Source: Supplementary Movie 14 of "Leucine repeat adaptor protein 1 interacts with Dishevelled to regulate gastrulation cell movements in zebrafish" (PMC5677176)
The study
The authors use zebrafish embryos to test what the adaptor protein Lurap1, the Wnt/PCP scaffold protein Dishevelled and the kinase JNK do in cell polarity, protrusions and movement during convergence and extension.

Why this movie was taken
It belongs to a series comparing single labelled cells under different treatments. Here wild-type embryos were injected with mRNA for a dominant negative JNK (dnJNK, 300 pg) to block JNK signalling. Labelled donor cells were transplanted at sphere stage into the margin of an unlabelled recipient given the same dnJNK injection, and cells located in the notochord were filmed live at about 90% epiboly. Green is membrane GFP (cell outline and protrusions); red is Histone2B-RFP (nucleus). Unlabelled neighbours are not visible. Single panel; anterior should be at the top, as in the matching figure. Such movies were taken every 15 or 30 s for 15 or 30 min; which applies here is not stated. The file has 30 frames, with no printed clock or scale bar.

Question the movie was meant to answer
What shape, orientation and protrusive activity do notochord cells have over time when JNK signalling is blocked?

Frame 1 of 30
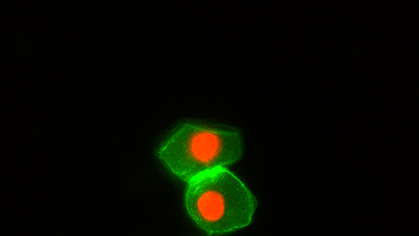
These are two transplanted notochord precursors in a late-gastrula zebrafish, packed among host cells that carry no label and so appear as empty space. In normal dorsal mesoderm at this stage, Wnt/PCP signalling helps cells elongate and align across the embryo's axis. Such cells make mostly mediolateral protrusions and wedge between neighbours, which narrows and lengthens the notochord. JNK can act downstream of Dishevelled, and here donor and host both carry dnJNK, so the movie tests whether cells deprived of JNK signalling still hold that shape, orientation and protrusive bias.

With anterior at the top, the anterior cell is polygonal and moderately elongated across the axis, roughly one and a half times as wide as long, with fine membrane-GFP spikes at one lateral tip. The posterior cell is rounder, with a small rounded bulge on one lateral side, possibly a bleb, and a short point at its posterior edge. The two cells adhere along a broad oblique contact, where membrane GFP is brightest, probably because two labelled membranes lie together and overlap in depth. Both H2B-RFP nuclei are compact and rounded, consistent with interphase. Mediolateral shape is thus uneven between the two cells; one frame cannot show whether their protrusions persist or favour a direction.

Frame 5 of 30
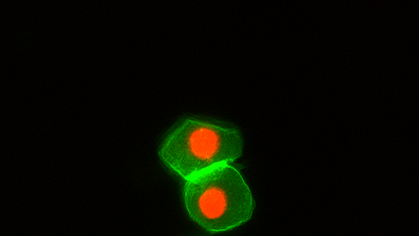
The dnJNK cells remain protrusive, but their protrusions are small and turn over within a few frames, probably one to two minutes. The anterior cell withdraws the fine spikes at its outer lateral tip. New thin membrane-GFP spikes then fan out laterally at the opposite end of the cell-cell contact, probably actin-based and probing unlabelled host neighbours; which of the two cells makes them is unclear. The posterior cell's posterior point flattens, re-forms and flattens again at the same place, so this may be one site that stays anchored rather than a protrusion that is lost; it lies at the edge of the field, where a fine thread could escape notice. The same cell pushes out a broad, faint lobe on its posterolateral side that soon subsides, and largely takes back its earlier lateral bulge. That fast, rounded rise and fall fits blebbing, though a small lamellipodium is possible.

The pair's shared contact lengthens by roughly a sixth and straightens, suggesting that adhesion is spreading, although a change in membrane tilt could contribute. Neither cell clearly elongates mediolaterally: the anterior one keeps its moderate width, the posterior one stays round. Blocking JNK therefore has not stopped protrusion here, but an orientation bias cannot yet be judged.

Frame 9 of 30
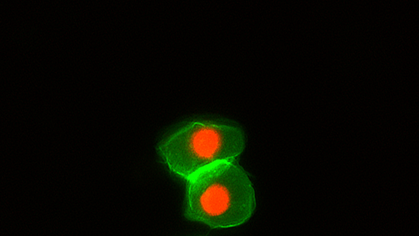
The dnJNK cells keep making short-lived protrusions, and those of the anterior cell now look bipolar. Its outer lateral tip, which had lost its spikes, regrows fine membrane-GFP spikes within a frame or two, and these shift along the flank. Spikes also persist at the opposite end of the shared contact, though their owner remains uncertain. The anterior cell becomes slightly slimmer and more lens-shaped, so some mediolateral character survives the JNK block.

The posterior cell is less directed. A thin-walled bulge lifts off its outer flank, while a broad, faint lobe spreads posterolaterally on the other side within a single frame, roughly where an earlier one subsided. Such speed fits blebbing, in which pressure pushes out membrane with weak cortical support, but without an actin marker lamellipodia remain possible. A thin posterior thread persists as the cell's rear edge moves anteriorly, so it is perhaps a retraction fibre rather than a filopodium. The cells' contact has stopped lengthening.

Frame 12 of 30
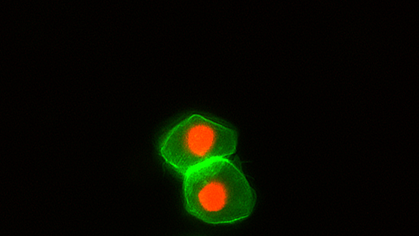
The anterior dnJNK cell loses part of its mediolateral elongation. Its outer lateral tip draws in early in the interval, while its front edge rises to a blunt anterior peak, leaving the cell shorter across the axis and more polygonal. The slimming seen earlier was therefore not sustained, as if lateral extension forms but is poorly stabilised, though neighbour pushing or a change in focal plane could contribute.

The posterior cell withdraws its posterolateral lobe within one frame and its posterior thread within about two, and a thin-walled bulge stands out again on its outer flank, still consistent with blebbing.

Fine filaments reach out on both lateral sides of the pair, some about half a nuclear diameter long, so filopodium-like probing across the axis persists even as the cell body shortens. At the end of the contact away from the anterior cell's outer tip, a dark cleft now separates the anterior cell from a thin, spiky sheet lying against the posterior cell. These protrusions thus probably belong to the posterior cell, which weakens my reading of the anterior one as bipolar. The bright contact first reaches further at this end, then draws back to its earlier length, so the cleft suggests a lifted cell edge or membrane tilt more than a net loss of adhesion.

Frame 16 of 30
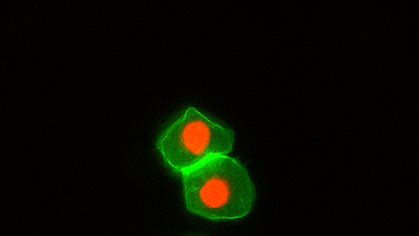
The anterior dnJNK cell now adds a protrusion along the embryo's axis. Its blunt anterior peak changes little at first, then within the last two frames it sharpens into a tapered projection with concave flanks. The peak advances further than the nucleus, so the cell front is extending beyond any overall shift. The cell nearly keeps its width but grows longer anteroposteriorly, further eroding its mediolateral elongation, though it is still wider than long. This could be active protrusion between host cells, although unlabelled neighbours might squeeze or pull the front into a point. Fine spikes also persist at its outer lateral tip, so protrusions now point in more than one direction.

The anterior nucleus tapers toward the contact and slips laterally while the posterior nucleus does not, so the line joining them tilts about six degrees further from the embryo's axis. The pair is thus slightly rearranging, perhaps pushed by unseen neighbours.

The posterior cell stays round. Its thin-walled flank bulge disappears, then returns within a few frames, which fits repeated blebbing, while the spiky sheet beside the contact shrinks to short spikes. Another fine posterior thread appears. The contact straightens without clearly lengthening, and the cleft at its end persists, so detachment has not spread.

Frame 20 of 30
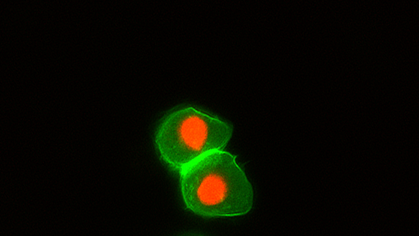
The anterior dnJNK cell does not maintain its anterior protrusion. The tapered peak blunts over one or two frames and its flank toward the outer tip fills into a rounded shoulder, leaving only a shallow corner. The axial protrusion was thus a brief excursion in a cell that stayed wider than long throughout. The same cell then draws its lateral side above the contact into a faint point, which partly recedes a frame later. Protrusions thus still form but change direction and are poorly stabilised, although pulling or release by unlabelled neighbours could contribute.

The posterior cell keeps its rounded form. Beside the contact it raises a small hooked spike that persists for about three frames, while its flank bulge again flattens and faintly returns.

The shared contact bows very slightly toward the anterior cell, perhaps from unequal tension or pressure. Its bounding cleft opens into a wide notch without clear contact shortening, so the anterior cell's free edge probably lifted rather than adhesion unzipping.

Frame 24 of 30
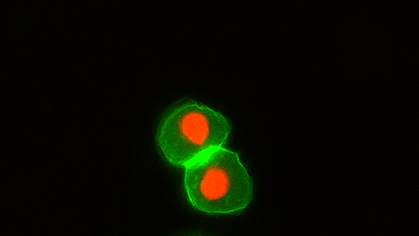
The anterior dnJNK cell rounds up further. Its blunt anterior corner first sharpens into a small folded peak, then smooths into an arc, and its width now only slightly exceeds its length, so little of the mediolateral elongation seen at the start remains. What elongation persists lies obliquely, roughly along the contact. The lateral side that had been drawn into a point collapses: its bright margin draws in and ruffles beneath a fainter outer membrane, then the corner refills within about two frames. The outer lateral tip also crumples and smooths, and a fine spike stands up at the front. These edges fit blebs or small lamellae that are repeatedly made but not stabilised into lateral extension.

The posterior cell's hooked spike widens into a small lobe, then flattens into a plain corner, and its flank at the other end of the contact pulls in, leaving a clearer notch there. The contact itself loses its slight bow and, in the last frame, thickens in appearance by roughly a quarter to a third without lengthening. The interface has probably tilted so that more membrane is seen face-on, though added or folded membrane is possible. Adhesion therefore holds while the free edges round, perhaps through greater cortical tension. Both nuclei shift anteriorly together, consistent with tissue movement or drift.

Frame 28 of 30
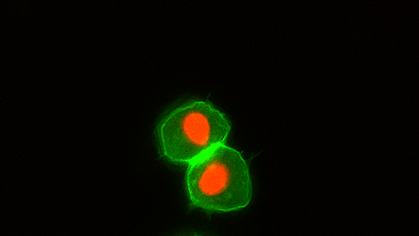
The dnJNK cells switch from mainly broad bulges to a burst of thin, filopodium-like spikes, which still point in many directions. Within the last two frames the anterior cell raises spikes from its front edge and a fine one from its outer lateral flank. The posterior cell sends a longer, faint filament laterally and shorter spikes from its rear edge. Protrusion initiation therefore persists under JNK block, but with no clear mediolateral bias in this pair.

The anterior cell's outer tip briefly sharpens, then flattens. Its opposite side ruffles and re-forms a corner, making the cell angular but still only slightly wider than long. Its rounding was therefore not a steady trend. The posterior cell's rear-corner bulge disappears within a frame or two, again like a bleb.

The contact thins and shortens slightly, consistent with partial reversal of its tilt, although slight detachment is possible. Only the posterior nucleus advances, becoming obliquely oval, so movement or deformation within that cell now fits better than shared drift.

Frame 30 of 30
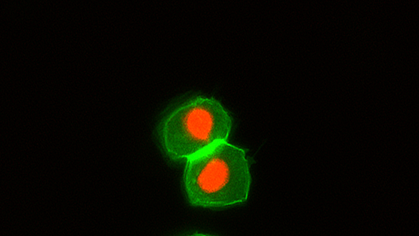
The burst of thin spikes is largely over within two frames, which fits these dnJNK cells starting protrusions readily but rarely stabilising them. The anterior cell loses its outer lateral spike and most front spikes, its inner corner rounds, and its front edge ruffles, leaving it only about a tenth wider than long; it keeps a modest elongation, but tilted about 30 degrees from the mediolateral axis, along the contact. The posterior cell loses its rear spikes as its rear edge flattens. On the flank near the end of the contact it raises a hooked spike that broadens into a corner, while the long filament on the same side persists, swings anteriorly and gains a small triangular sheet near its base, perhaps a lamellipodium.

The contact turns slightly toward the mediolateral axis and shortens no further, which argues against the detachment I allowed for earlier. Both cells, their contact and their nuclei move anteriorly almost as a block, and the front of a third labelled cell comes into view behind them, so tissue movement or drift is back in play.

Overall, this pair stays adherent and protrusive in many directions without sustained mediolateral elongation. A wild-type notochord cell in the same study's Movie 7 stays about three times longer than wide and aligned across the axis, so the contrast fits JNK helping to stabilise polarity, but single examples cannot prove it.

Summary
Notochord precursors normally use planar polarity signals to elongate across the embryo's axis and stabilise mediolateral protrusions, wedging between neighbours to narrow and lengthen the tissue. Here two dnJNK cells stay adherent, motile at their edges and protrusive, but they do not keep that bias. If frames are 30 s apart, as 30 frames in 15 min would suggest, the movie spans about 14.5 min; at 15 s, times halve.

At the start the anterior cell's long axis is about 1.5 times its short one and lies near mediolateral. It becomes briefly slimmer (frame 9, about 4 min), raises an anterior peak (frame 16, about 7.5 min), then rounds (frame 24, about 11.5 min). It ends only about a tenth wider than long, with a remaining elongation of about 1.3 tilted some 30 degrees, along the contact. The posterior cell stays roughly isodiametric, with repeated rounded bulges. Thin spikes burst out around frame 28 and are mostly gone by frame 30, except one lateral filament. The contact lengthens by roughly a sixth by frame 5 and then persists. The line joining the nuclei tilts from about 6 to 19 degrees off the embryo's axis by frame 16, then partly returns. Overall both cells shift anteriorly, by roughly 0.7 to 1 nuclear diameter, and a third labelled cell comes into view behind them (frames 29–30), so tissue movement, drift or both are likely.

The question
The movie answers the question partly. Under JNK block these two cells are rounded to polygonal, and the mediolateral elongation of the anterior one falls between frames 1 and 30. Protrusive activity continues: fine spikes, broad lobes and rounded bulges form within a frame or two and usually vanish within a few. They point laterally (frames 1, 9–12), posteriorly (frame 9), anteriorly (frame 16) and in several directions at once (frame 28), with no clear sustained mediolateral bias. Lateral protrusions are not lost, as frame 30 shows. A wild-type notochord cell from the same study (Movie 7) keeps an aspect ratio of about 3 (2.7–3.4), lies across the axis throughout and protrudes mainly from its lateral end. The dnJNK pair never approaches this, even at its start. Still, one pair against one single wild-type cell, no actin marker and invisible neighbours prevent attributing the difference firmly to JNK or separating active protrusion from passive deformation.

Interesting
1. The anterior nucleus, nearly round at first, becomes teardrop-shaped, tapering toward the cell-cell contact (frames 16, 24, 30), while the posterior one becomes an oblique oval by frame 30. Between frames 24 and 28 the nuclei also come about a tenth closer, more through movement of the posterior nucleus than of its cell. Forces from the contact or crowding may reach the nuclei through the cytoskeleton. The shape is clear, the cause a guess. Test by ablating the contact, or by imaging nuclei in 3D with disrupted LINC complexes.

2. The contact persists while free edges constantly remodel. Strong adhesion between these cells might limit intercalation between them, or they may be recent sisters. It might also hold the anterior cell's long axis oblique. Persistence is clear; these explanations are speculative. Test with cadherin and myosin reporters, lineage tracking and contact lifetimes in control and dnJNK cells.

3. The posterior cell repeatedly bulges at its outer flank (frames 1, 8, 12), suggesting weak cortical attachment or raised pressure. The bulges are shallow, unlike the spherical, necked blebs of MZlurap1 neuroectoderm cells in the same study's Movie 9, so a bleb reading is only tentative, and JNK block is not shown to cause them. Test by imaging membrane with an F-actin reporter, inhibiting myosin, and comparing bulge rates with controls.

